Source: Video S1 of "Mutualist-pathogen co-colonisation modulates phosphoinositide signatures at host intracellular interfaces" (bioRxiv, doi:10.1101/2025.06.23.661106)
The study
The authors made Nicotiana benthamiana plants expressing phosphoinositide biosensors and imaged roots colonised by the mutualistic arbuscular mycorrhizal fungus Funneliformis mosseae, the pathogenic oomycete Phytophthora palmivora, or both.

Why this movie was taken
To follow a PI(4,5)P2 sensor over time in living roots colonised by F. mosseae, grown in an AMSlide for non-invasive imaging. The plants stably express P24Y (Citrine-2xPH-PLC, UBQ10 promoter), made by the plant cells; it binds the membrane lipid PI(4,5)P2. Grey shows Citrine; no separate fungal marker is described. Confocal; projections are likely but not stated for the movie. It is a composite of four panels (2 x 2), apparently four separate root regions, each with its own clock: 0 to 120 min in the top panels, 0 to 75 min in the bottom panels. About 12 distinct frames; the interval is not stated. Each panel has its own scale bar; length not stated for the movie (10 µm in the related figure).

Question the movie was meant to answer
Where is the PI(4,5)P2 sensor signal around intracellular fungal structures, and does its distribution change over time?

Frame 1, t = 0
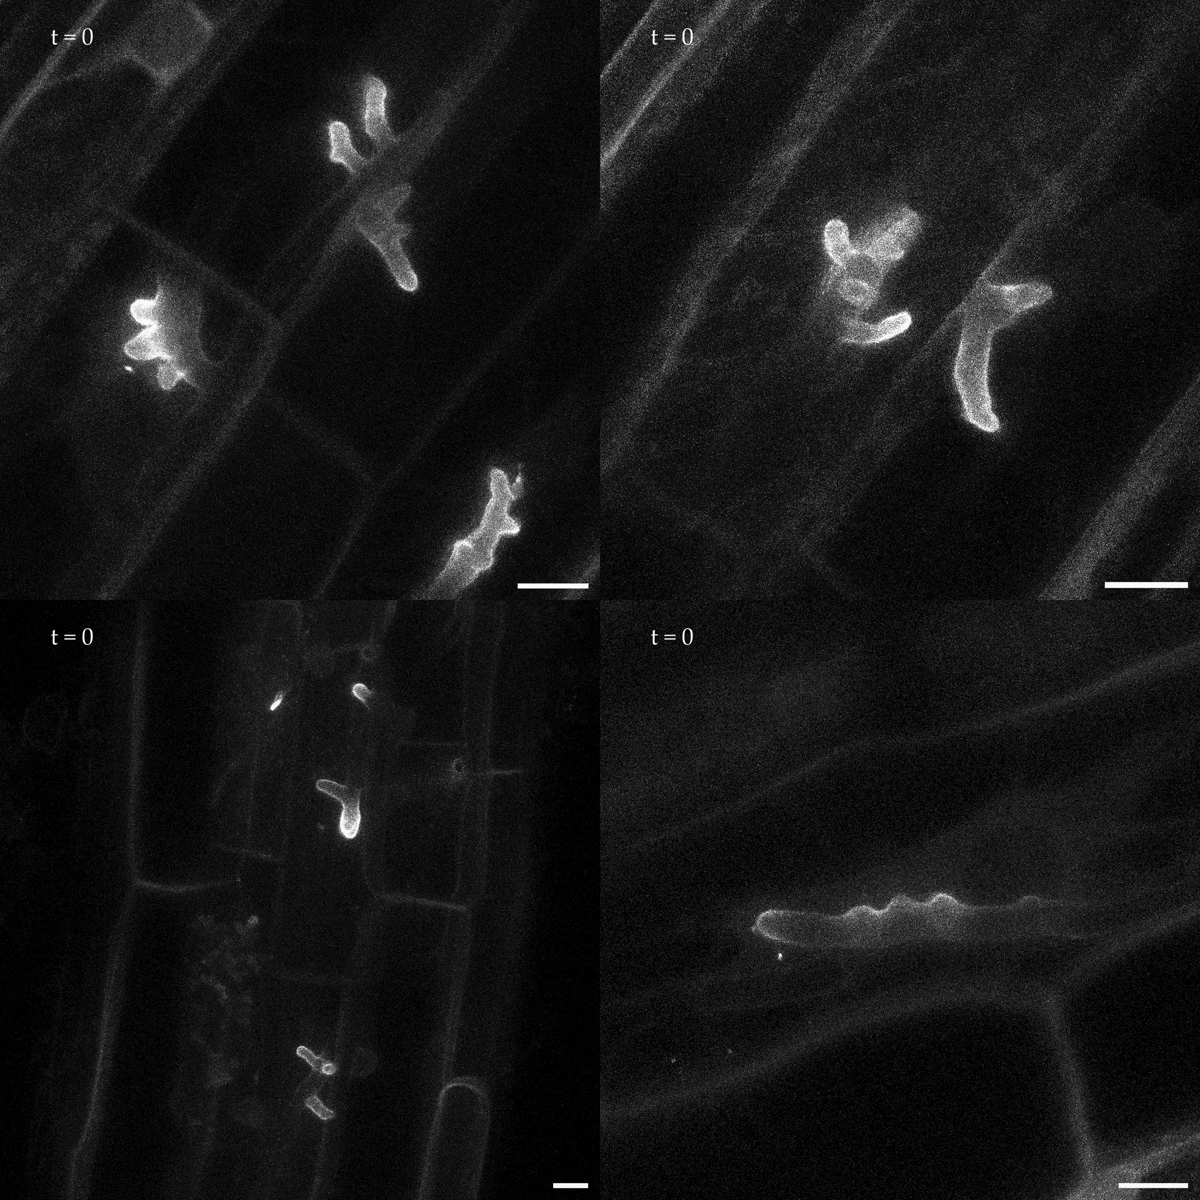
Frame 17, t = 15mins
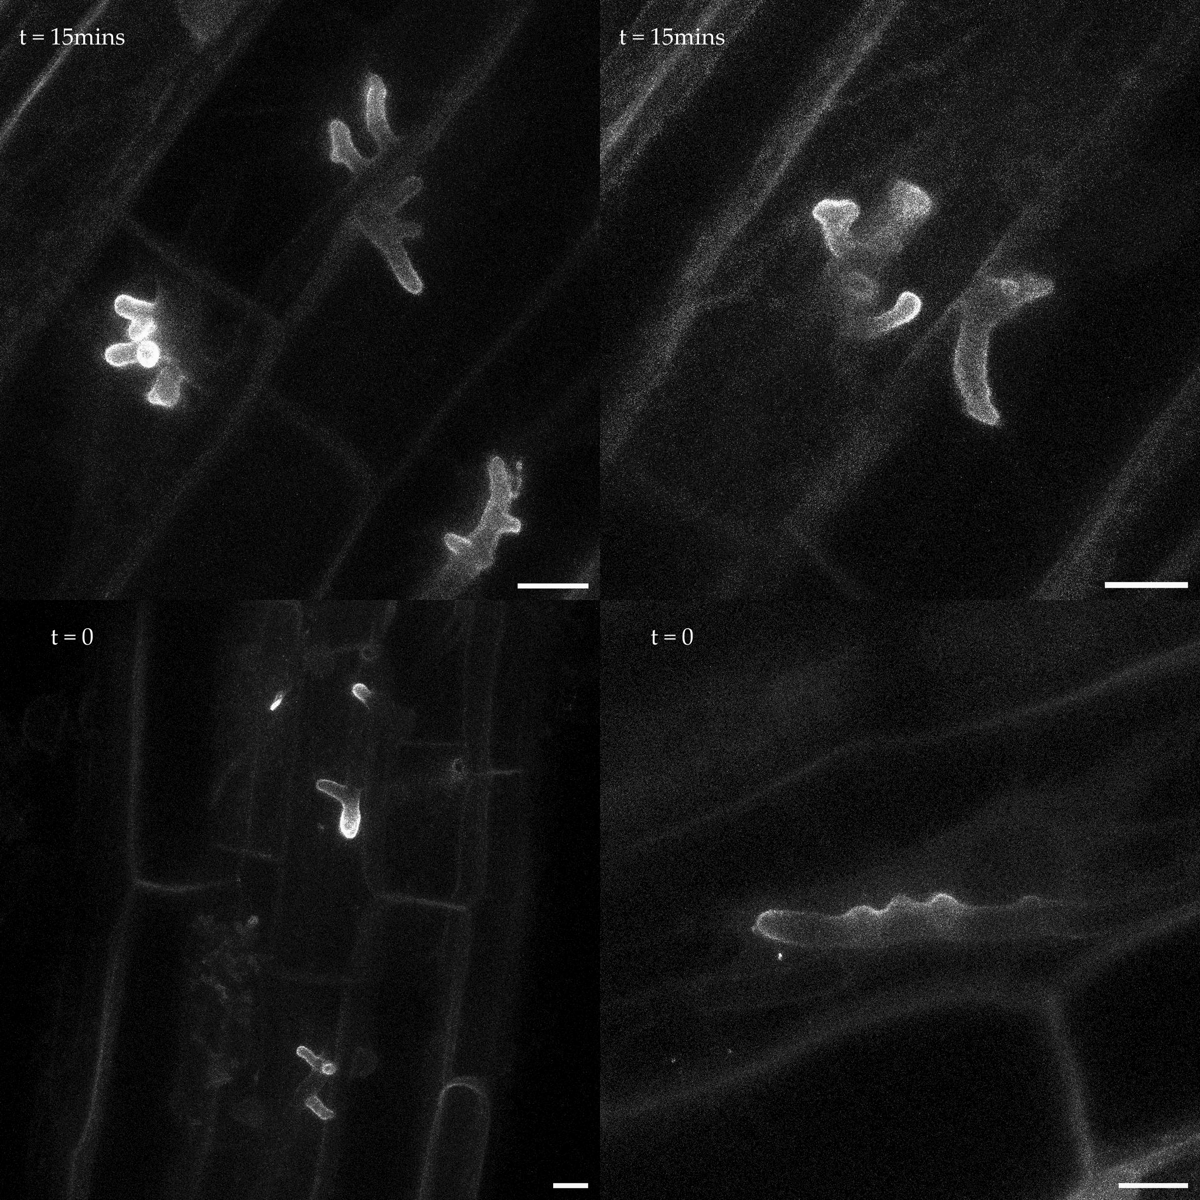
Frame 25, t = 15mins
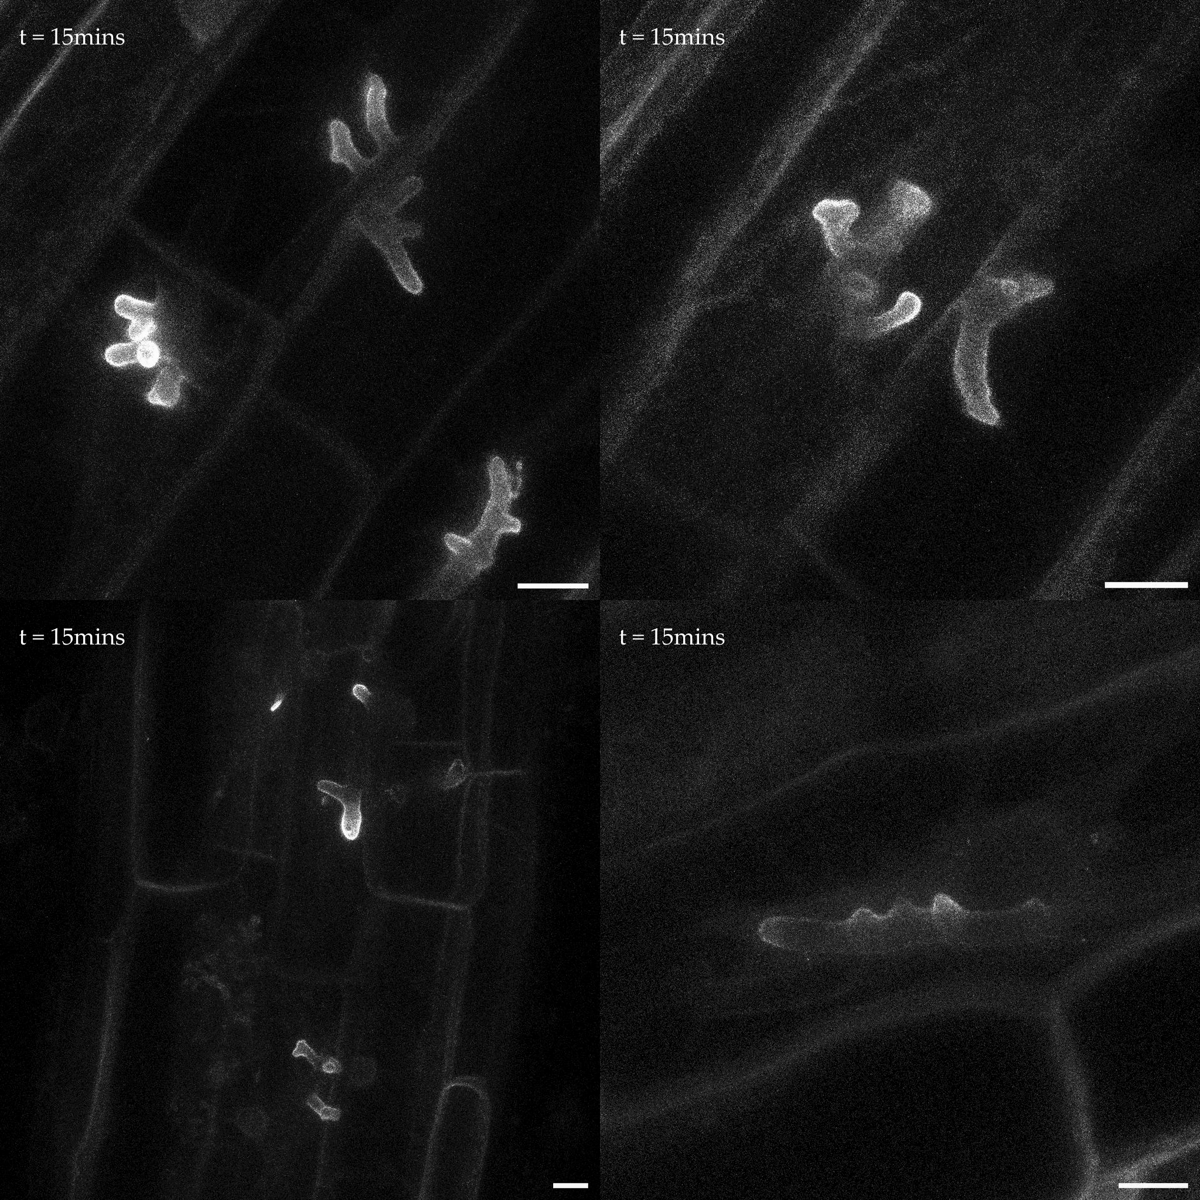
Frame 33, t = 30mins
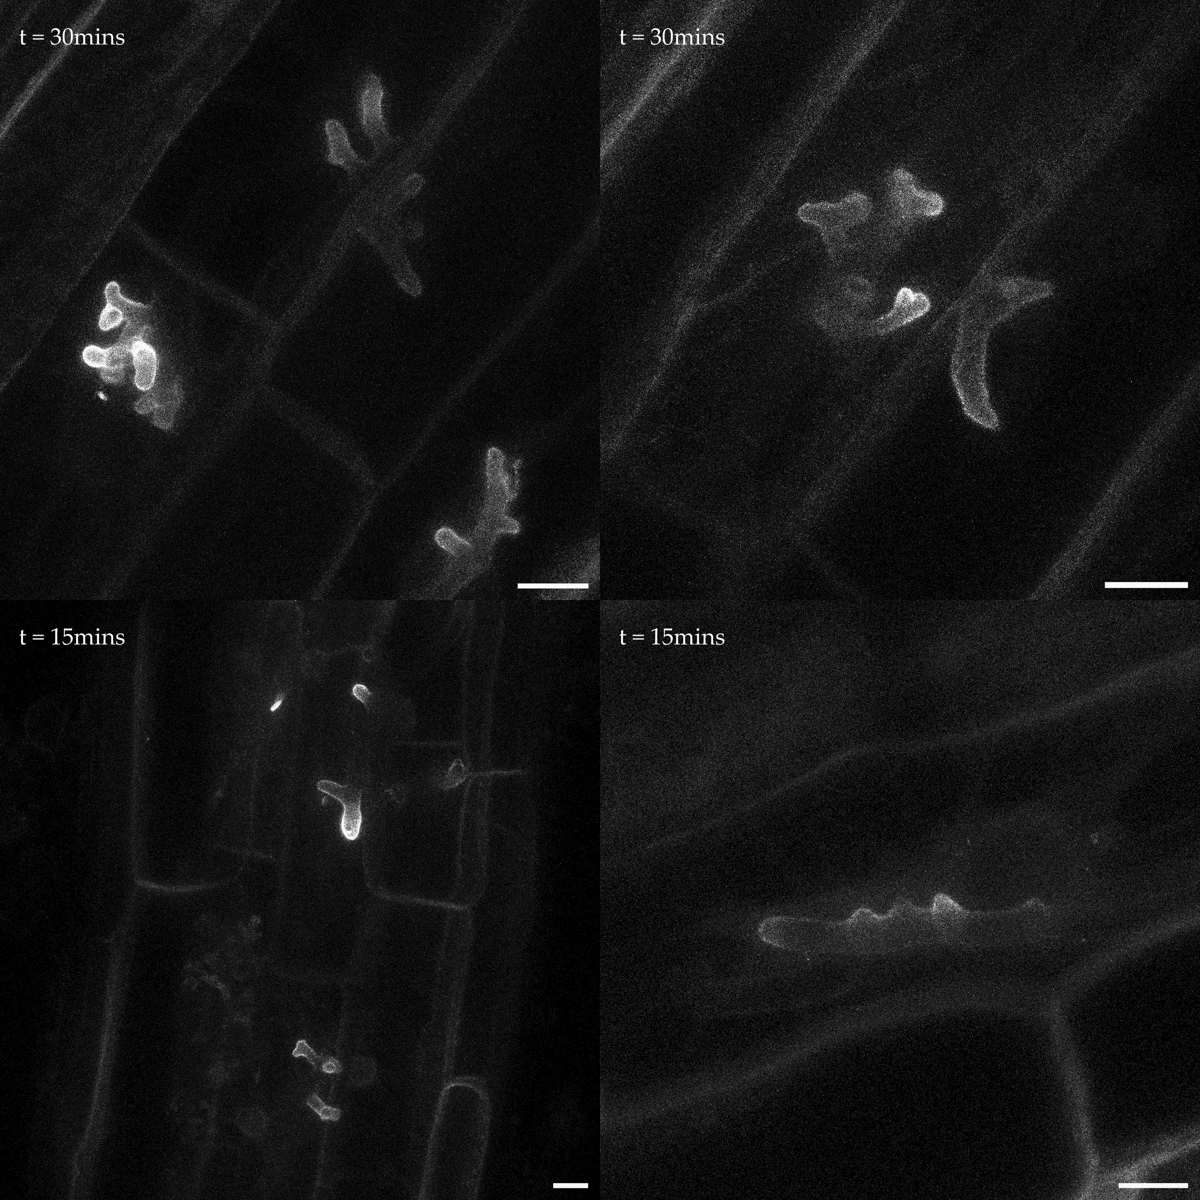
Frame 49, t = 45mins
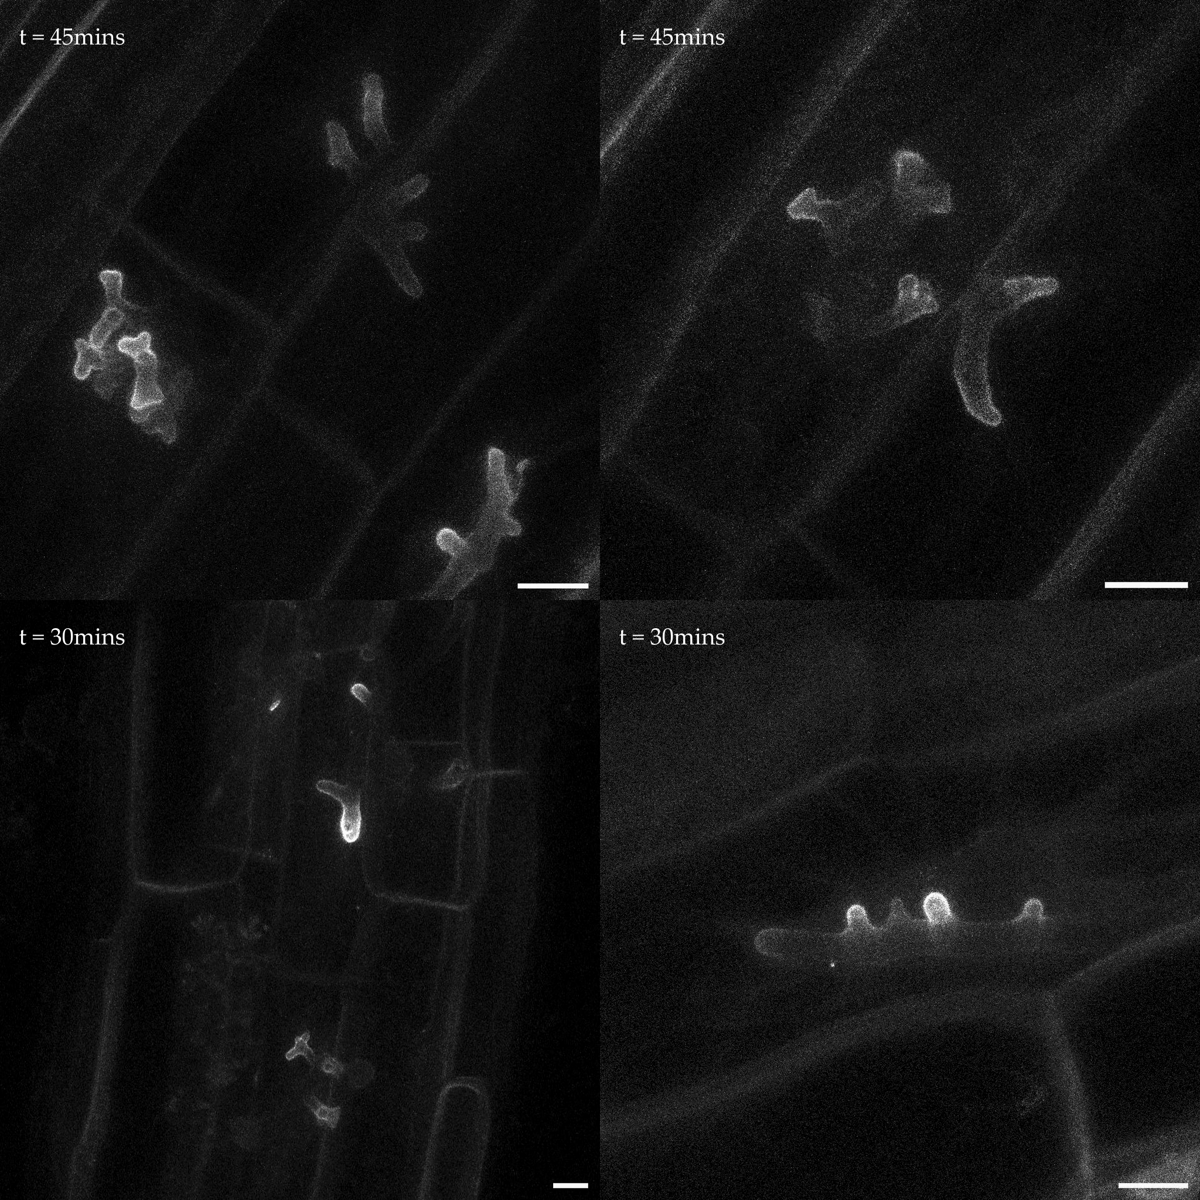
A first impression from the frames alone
Branch sites are already marked by a one-sided row of PI(4,5)P2-rich bumps before the branches grow. Seen: at t=0 about four bright bumps lie along one flank only. By 30 min (own clock) they are knobs, by 45 min short branches, and by 60-75 min several have lobed or forked ends. The opposite flank produces nothing visible. Established: arbuscule branches are wrapped by new host membrane, and PI(4,5)P2 can help organise polarised secretion in plant cells. Inference: the host may define several branch sites along a trunk at once, like lateral branches on an intracellular hypha in coil-type colonisation, rather than following repeated forking of one tip. The alternative is that the fungus bulges first and the host lipid follows. Background and static images would not reveal this order.

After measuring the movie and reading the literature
Four fungal side branches sprout together in one cell
In one living root cell, four small lipid-sensor-labelled bulges along one visible side of a fungal hypha grew into branches together over 75 minutes while the hypha's own tip lost the signal, but the movie cannot show whether the plant lipid marked the sites before the fungus bulged.

Arbuscular mycorrhizal fungi grow inside root cells wrapped in a new plant membrane. This movie follows a plant sensor for the lipid PI(4,5)P2. The first reader saw a one-sided row of bright bumps become branches and suggested that the plant marks branch sites beforehand.

The key test, which comes first, lipid or bulge, cannot be run: there are no images before the bulges, only one every 15 minutes, no fungal marker and no neutral membrane marker.

The bumps are real. In one structure, 4 of 4 bumps became branches. All four already rise 4-10 pixels at the first image, against an edge roughness of 0.24 pixels, so a flat but bright site was seen at 0 of 4. The lipid is not in separate spots then: the edge between the first three bumps is as bright as the bumps (129 and 95 against 114, 86 and 141), and the fourth bump is hardly above the shaft (50 against 40). Meanwhile the hypha's old tip fell from 128 to 9, and wall signal in the panel did not fall.

The part of the idea that holds is that several side branches start nearly together on one hypha (about 90% likely). The part untested is plant pre-marking (about 12%). One-sidedness is an outline in a projection; the top-left trunk carries bumps on both flanks.

I then asked whether signal simply follows growth. The result is mixed. A lower-left tip stayed bright while advancing 17 um, and 3 of 7 stationary tips lost over 70% of their signal. But 4 of 7 kept half or more: the top-left left bump and trunk apex stopped after about 30 minutes and brightened, and two top-right tips hardly moved yet stayed outlined. One lower-right branch grew while dim, and the lower-left tip was bright before its fast growth. Fading in the top-left panel is partly general, because its wall region also dimmed. So redistribution of the sensor to growing membrane is about 50% likely as the explanation, and is claimed only for this structure. Tip brightness need not be lipid-specific: a rice membrane protein is also strongest at trunk and branch tips.

The preprint reports signal at expanding tips, none prominent at non-growing tips, and arbuscules that often branch off hyphae. Its Figure 1G shows only the top-left region; Figures 2 and 3, the graphical abstract and the supplement text do not describe this sequence. The same fungus in rice is described as forking dichotomously. What is left is one clear example of several lateral branches starting together as the old tip dims: a new case of a known kind.

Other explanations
(1) Host lipid marks discrete sites before bulging: not seen at 0 of 4 sites (all bulged at t=0); saddles as bright as bumps; B4 starts near shaft level (50 vs 40). For it: the lower-left tip is bright before fast growth, and the enriched flank is the one that branches. Untested before t=0. About 0.12.
(2) Broad enriched flank zone that resolves into branch tips: for, saddles 129/95 vs opposite rim 34-40; against, it already carries bulges and B4 lies outside; 1 structure. About 0.15, can coexist.
(3) Extra membrane or cytoplasm rather than lipid-specific enrichment: no neutral marker in the movie. The paper describes its PI4P sensor as uniform around fungal structures, which argues against, in different roots; rice eGFP-SCAMP is strongest at trunk and branch tips. About 0.25 as a contributor.
(4) Projection makes the row look one-sided: likely in part; an even label would not make one silhouette rim 2-3 times brighter.
(5) Bleaching or depth change: not the cause of the lower-right tip loss judged by the wall, though depth may contribute. In the top-left panel the wall region falls 43 to 9, so fading there, including the stalled right bump, is partly non-specific.
(6) Saturation: rejected.

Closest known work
Nearest opened: the source preprint 10.1101/2025.06.23.661106; same sensor, movie and tip enrichment. Left over: 4 lateral branches starting together in 1 structure as the old tip dims. PMC13282384 (opened, passages): rice eGFP-SCAMP strongest at trunk and branch tips; F. mosseae in rice cortex described as straight trunks that fork dichotomously; differs from the lateral row. PMC9991063 (opened, passages): same PI(4,5)P2 sensor at growing infection-thread tips; bacteria, not fungus. PMC6934022 (opened, passages): TPLATE-GFP at tips and branches of intracellular hyphae. PMC7145992 (opened, passages): trunk, then repeated dichotomous branching. PMC11808451 (opened, passages): AMSlide imaging of arbuscule branching in rice. Ivanov & Harrison 2019 (not opened, not found in my searches; quoted): PI(4,5)P2 at linear hyphae tips and newly forming thick branches in Medicago, already linking the lipid to new branches.

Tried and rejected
Discrete patches at t=0: rejected. Starting brightness predicts branching: fails for dim B2 and B4 and for the brightest top-left bump, which stalls. 'Continued brightness goes with continued growth', stated in my first draft: withdrawn, since 4 of 7 stationary tips keep half or more of their signal. One-sidedness as a rule: rejected, top-left trunk has both flanks. Regular spacing: 4 sites only, not testable. Bump heights after t=0 unreliable for B4, so only t=0 heights are used. Tip positions in a check are not drift-corrected; the last lower-left side arm and lower-right old tip positions are unreliable because signal is near background.

